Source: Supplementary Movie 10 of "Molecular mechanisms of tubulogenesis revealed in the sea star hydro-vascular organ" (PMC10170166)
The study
The authors use live embryos and larvae of the sea star Patiria miniata to ask how cells build the hydro-vascular organ, a pair of epithelial tubes that arise from the tip of the developing gut. They examine cell migration, cell division and signalling pathways.

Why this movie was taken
It belongs to the part on cell division in the tubes and is an example of cell tracking in a growing tube. No drug or knockout is mentioned for it. Nuclei are cyan (H2B-GFP) and actin is magenta (LifeAct-mCherry), both from injected mRNA. Red and green marks and lines are tracking overlays, not fluorescence. Larvae were held in low-melting agarose at about 22 °C and filmed on a spinning disk confocal microscope; this is probably a projection of a z-stack. Single panel; the printed clock (hours:minutes) runs from 00:00 to 09:20, with 113 frames, so about 5 min apart. Scale bar 20 µm. Which tube (left or right) is shown and how the body axes lie in the frame are not stated.

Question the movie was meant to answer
How does cell division in the tube relate, if at all, to the direction in which the cells move and the tube grows?

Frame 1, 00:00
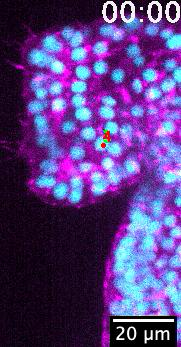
The hydro-vascular organ starts as two epithelial outgrowths from the tip of the larval gut, and one of these tubes has already budded out as a broad, blunt lobe. A wider companion recording of the same larva (Supplementary Movie 7) shows that this is the tube opposite the tracked right one, so it is the left tube, with its base near the future mouth and its free end pointing posteriorly along the gut. Its cells form a wall probably enclosing a lumen, although this projection does not resolve one, with their basal sides facing the fluid-filled blastocoel. The dark gap in the close-up is probably that cavity, between the tube and the gut wall, where nuclei crowd tightly behind a continuous actin-rich edge.

LifeAct outlines the tube's cortex and shows fine, filopodium-like protrusions reaching into the cavity from the side away from the gut. Such protrusions suggest exploratory, migratory cells, but one frame cannot show whether they pull the tube forward. H2B marks mostly rounded nuclei, consistent with interphase; I see no unambiguous metaphase plate or separating chromosomes. The tracking marks sit among cells in the body of the tube rather than at its protrusive edge.

A tube can lengthen by migration, by adding cells, or by both. In kidney tubules, for example, divisions aligned with the long axis are thought to lengthen the tube after cell rearrangement has set its diameter (PMC4695853). Following tracked cells and any daughters will test whether division here is aligned with cell movement and outgrowth, or mainly supplies cells that are then moved by other forces.

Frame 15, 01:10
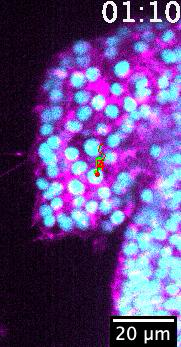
The tube's cells shift together along the flank of the gut, and the distal face advances roughly 9–10 µm in 70 min. The tracked nucleus travels about 10 µm among its neighbours, and cells at the tube's proximal shoulder move about 8 µm, so this is collective displacement of the whole tube rather than one cell pushing through or the end stretching away. The gut's own nuclei slide 1–2 µm the same way, so only a small part is whole-larva drift. The side facing away from the gut does not gain ground, so its protrusions do not mark the advancing front here. Fine LifeAct protrusions persist there and also reach from the advancing corner by 01:00.

The tracked nucleus stays single and rounded, so its movement so far needs no division. Narrow, bright nuclei near the tube's base around 00:35 may be mitotic, but I cannot resolve sister chromosomes.

A lone nucleus appears at the tube's distal corner next to the gut by 00:15, and by 00:35 it lies free in the blastocoel with a branched actin process; it is probably a migratory mesenchyme cell. It crosses in front of the distal face, and its nucleus is gone from view by 00:55. Whether it had been touching or part of the tube I cannot tell.

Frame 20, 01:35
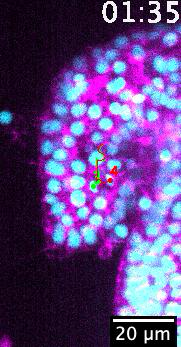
The tracked cell divides, and it does so across its path rather than along it. Its H2B-labelled chromatin narrows into an elongated plate by about 01:20–01:30, consistent with metaphase, with the plate's long axis roughly parallel to the cell's previous travel. By 01:35 two small chromatin masses lie about 5–6 µm apart on either side of that line, as expected if the spindle lay perpendicular to the plate. The overlay labels partly cover the chromatin, and a projection hides any tilt in depth.

Meanwhile the tube's advancing face gains roughly 5–6 µm along the gut, with neighbouring interphase cells moving too; gut nuclei slide about 2 µm the same way, so over a third of this may be drift. This one division therefore adds a cell across the tube while the tissue moves lengthwise, which argues against oriented division pushing this cell forward. One event cannot establish a rule.

A second cell, near the tube's base, divides differently. Its irregular chromatin mass at 01:10 is replaced at 01:15 by two thin, parallel plates about 11 µm apart, probably sister sets in late anaphase, and they thicken by 01:30–01:35. They separate more along the gut than across it, but the tube bends here, so their angle to local cell movement is unclear.

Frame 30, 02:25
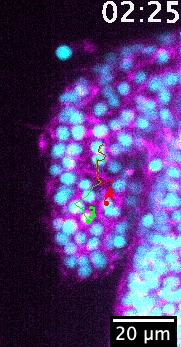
Two neighbouring divisions in the tube's body take different directions while the tissue carries all the daughters lengthwise. The tracked cell's daughters separate across the tube, to about 11 µm by 01:45 and 13–14 µm by 01:50–02:00, tilted somewhat from strictly transverse. LifeAct is bright between them, perhaps marking the cleavage site or new cell border. Their nuclei become larger and rounder by about 02:10, consistent with chromatin decondensation. From 01:45 to 02:25 both advance about 7 µm toward the tip and draw back to roughly 8 µm apart, so the sideways displacement from division is brief and partly reversed.

The cell just behind them also divides, but lengthwise. From 01:45 to 01:55 its chromatin forms a clear metaphase plate lying 20–35° from the tube's length, which predicts a mostly transverse division. By 02:00 the plate has swung to nearly crosswise, and at 02:05 two flat chromatin plates lie about 11 µm apart, within 20° of the direction of travel. The spindle probably turned before anaphase, though rotation in depth could exaggerate it; in fly epithelium, tissue stress can reorient divisions during metaphase (PMC11165716). Division direction is therefore not fixed in this region.

The tip gains about 9 µm along the gut, mostly after 01:50, and changes from blunt to tapered as the outer flank moves inward. Gut nuclei slide about 3 µm the same way, so perhaps a third is drift. Narrowing with lengthening suggests cell rearrangement or collective migration, though projection could exaggerate it.

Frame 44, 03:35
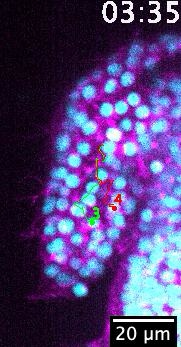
The tube's forward advance has nearly stalled, and both daughters pause with it: from 02:25 to 03:35 each shifts only about 1–3 µm, with little net advance toward the tip, and they stay about 8–9 µm apart. Cells at the tube's base also move only about 1 µm. They move when the tissue moves and stop when it stops, supporting collective displacement rather than a push from division. The gut beside the tube slips about 2 µm the opposite way, so relative to the gut the tip still gains about 4 µm, and drift may hide part of a slower advance. Both nuclei remain single and rounded, consistent with interphase.

The tip itself gains perhaps 2 µm but broadens as its outer side spreads roughly 3–5 µm into the blastocoel while the shoulder near the base draws inward. The tube may therefore be reorienting. This partly reverses the taper, so the earlier narrowing was not sustained convergence.

Free cells, probably mesenchyme, pass nearby: one follows the outer flank tipward from about 02:40 to 03:10, and another appears between tube and gut at 03:00, then sits against the tip. That nucleus should not be counted as tube growth. A long LifeAct process beside it by 03:35 could belong to either cell type.

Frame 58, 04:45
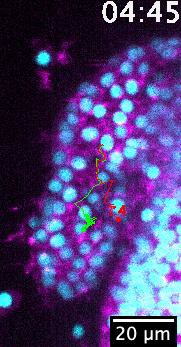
The tube resumes modest growth, now bending away from the gut: its distal nuclei advance about 4–5 µm tipward, its outer distal flank spreads 4–5 µm into the blastocoel, and the shoulder draws inward. This supports reorientation, and shows that the outward side can gain ground. The gut's edge shifts only about 1–2 µm toward the blastocoel, and its cells slip slightly baseward, so drift or gut pushing can explain little of it.

Both daughters move about 3–4 µm, mostly tipward, but diverge from roughly 9 to 12 µm apart, the second drifting outward as its neighbourhood widens. Neither redivides, so this late spreading probably reflects tissue deformation rather than spindle force. Their side-by-side arrangement persists while the tube advances.

The cell at the tip proves to be free, probably mesenchyme: it slides around the tip to the outer side and separates by 04:35. Fine LifeAct protrusions remain on the distal outer flank afterwards, so at least some probably belong to the tube, consistent with migratory activity there.

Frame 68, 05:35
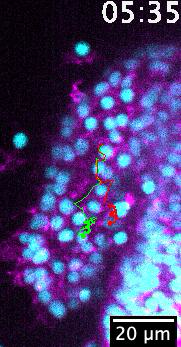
The tube lengthens steadily while continuing to bend away from the gut. Its leading nuclei advance about 6 µm, obliquely into the blastocoel, and the cleft on its gut side widens. Nuclei near the base also shift several micrometres tipward, so whole-tube displacement or drift contributes.

The two daughters advance only about 2 µm and draw back from about 12 to 9–10 µm apart, remaining broadly side by side. The stretch between them and the tip lengthens by about 4–5 µm without either redividing. Cell rearrangement, cell stretching or distal migration could explain this; division elsewhere cannot be excluded. This qualifies the earlier picture of daughters moving in step with the tip. The partial reversal of their separation fits changing tissue shape better than a lasting effect of their division.

A free, probably mesenchymal cell extends LifeAct-rich processes toward the tube's proximal outer flank around 04:55–05:00. A bright, branched actin patch remains there at 05:35, but may belong to a tube cell; I cannot tell whether contact triggered it.

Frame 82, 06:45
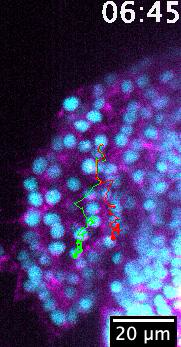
The cells in the tube's body now move faster than its tip. The daughters advance about 7 and 5 µm toward the tip, and nuclei nearer the base shift by comparable amounts, while the leading nuclei gain only 2–3 µm, mostly before 06:20. The stretch beyond the daughters therefore shortens again, making its earlier lengthening look temporary rather than lasting distal extension. The middle of the outer flank bulges about 5 µm into the blastocoel, so arriving cells probably widen the tube; rigid drift would not produce this mismatch.

The daughters diverge from about 10 to 13 µm, one moving farther and outward, without redividing. This again suggests that the deforming tissue, not division, sets their spacing.

Fine LifeAct protrusions persist along the outer flank; around 05:45–06:00 a long process spans toward a free, probably mesenchymal cell, but its owner is unclear. A bright nucleus appears at the proximal actin patch by 06:10 and stays, perhaps a mesenchyme cell that has attached.

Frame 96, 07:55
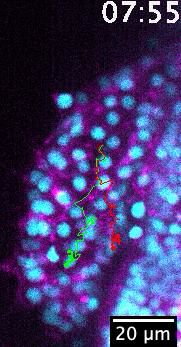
The tube keeps recruiting cells from its base while its tip barely lengthens. Nuclei near the base travel about 7–8 µm outward and tipward, whereas the leading nuclei gain only about 2–3 µm and the distal end becomes blunter on its outer side. Such unequal motion again points to cells flowing into and rearranging within the wall, not rigid drift.

The daughters advance more slowly, about 3–4 µm, mainly toward the end of the interval. They diverge from about 13 to 16 µm without redividing, the outer one veering toward the outer flank. More than six hours after their division, tissue flow is the likelier cause.

A compact, bright, pointed H2B mass appears beside the outer daughter at 07:55. It may be chromatin condensing for mitosis, but a dying cell is possible.

In the cleft by the gut, a nucleus apparently moves baseward, against the tube's flow, then stalls by 07:30; it is probably a mesenchyme cell. LifeAct protrusions on the distal outer flank become sparser, though bleaching or focus could contribute.

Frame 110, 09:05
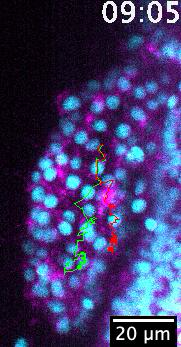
The tube's end reshapes without lasting lengthening. Its leading nuclei edge forward by 08:20, then draw back, while the distal outer flank moves inward, making the end more tapered. Several nuclei in the body still travel about 4–6 µm outward and slightly tipward, consistent with continued rearrangement in the wall.

The compact chromatin beside the outer daughter was mitotic, not dying. It stays a single bright plate lying near lengthwise until 08:05, and at 08:10 it splits into two narrow sister plates about 5 µm apart, which reach about 8 µm by 08:15. They separate mostly across the tube, so this division, like the tracked one, first places its daughters side by side. The arrangement does not last: by 08:45 the pair, now rounded nuclei about 5 µm apart, has turned to lie nearly lengthwise. Tissue movement can thus undo the direction set by a division within about half an hour.

The tracked daughters end about 10–12 µm apart, down from 16 µm. The outer daughter's nucleus moves steadily inward from about 08:20 as the flank narrows and one of the new sister nuclei comes to lie on its outer side; the track itself catches up in a step after 08:40.

Fine LifeAct protrusions reappear on the outer flank, so their earlier sparseness was not lasting loss. A broad LifeAct-rich patch forms over the gut-facing side by 09:05, perhaps local contraction or an overlying mesenchyme cell.

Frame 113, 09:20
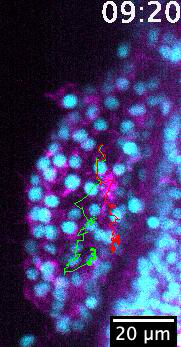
The tube holds its length over these last 15 minutes while actin remodels at its surface. Its leading nuclei stay in place, but a spiky LifeAct process about 5 µm long extends from the proximal outer corner by 09:20, beside a bright nucleus that may belong to an attached mesenchyme cell. The LifeAct patch over the gut-facing side narrows and shifts slightly baseward. That fits either passing contraction or a cell crawling over the tube.

Two nuclei between the daughter tracks close up until they nearly touch, consistent with local rearrangement or overlap in depth. The outer daughter's faint nucleus keeps drifting inward by about 2 µm, with a recently formed sister nucleus close on its outer side. The daughters' late convergence to about 9 µm therefore looks like real rearrangement in the narrowing distal wall, though the nucleus is dim and crowded.

Overall, the tracked division was transverse to travel, a neighbour's was lengthwise, and a later one was transverse before its daughters turned lengthwise. All these daughters were carried by the tissue, so here division supplies cells while collective movement carries them. A handful of divisions in projection cannot establish a tube-wide rule.

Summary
The left tube grows from the gut tip, pointing posteriorly, as an epithelium whose cells travel together, and divisions add cells within it. Its leading end finishes about 40 µm farther along the gut; the gut's own cells slide about 5–7 µm the same way, so drift explains a minor part. More than half comes by 02:25, as the tube changes from a broad lobe (00:00) to a narrower one (02:25); cells at the base move most of this distance too, so the tube advances largely as a sheet. Advance then nearly stalls until 03:35, partly because the gut slips back, and resumes more slowly as the tube bends into the blastocoel (04:45–05:35). From 05:35 to 07:55, cells in the body and base outpace the tip, probably by rearranging within the wall. After 08:20 the end reshapes without lasting gain.

One tracked cell moves about 12 µm lengthwise, divides across its path at 01:25–01:35, and leaves daughters that travel on without redividing. A neighbour divides lengthwise at 02:05. LifeAct-rich protrusions come and go along the outer surface, consistent with migratory activity. Free, probably mesenchymal cells visit the tube repeatedly.

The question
The movie points to no fixed relation between division direction and growth. The tracked cell was already moving lengthwise before it divided, its plate lay along its path (01:25–01:30), and its daughters separated across it (01:35–01:45), then resumed lengthwise travel (02:25). The cell just behind it divided within about 20° of lengthwise (02:05), after its plate turned. A third, near the base, probably also divided along the gut (01:15). A fourth divided mostly across the tube (08:10), but its daughters turned nearly lengthwise by 08:45. Cells around both kinds of division moved lengthwise alike, so division supplied cells that the tissue carried. This agrees with the authors' supplementary comparison of division angles (56 cells), marked not significant. A few divisions, flattened in projection, cannot show the full distribution or whether growth needs division.

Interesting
1. Free, probably mesenchymal cells touch the tube (03:00–04:35), and one may attach to its proximal outer flank from 06:10, with a spiky actin process beside it at 09:20. They could guide or anchor the tube. Contact is likely, function a guess. Test by labelling them separately, then ablating them.

2. Advance is episodic, and width changes reversibly: narrowing by 02:25, rebroadening by 03:35, bulging at 06:45. This could reflect alternating migration and rearrangement in the wall. The pattern is moderately certain; drift and projection may exaggerate it. Test with a membrane marker in 3D, correcting for drift, and by blocking actin or myosin locally.

3. A metaphase plate swings from near lengthwise (01:55) to crosswise (02:00) before its cell divides lengthwise, and a later pair of daughters turns from side by side (08:15) to in line (08:45). Tissue stress or cell crowding could set both, as stress reorients metaphase in fly epithelium (PMC11165716). The turning is visible, its cause a guess. Test by measuring spindle and cell-shape axes in 3D across many divisions, with laser cuts to alter tension.

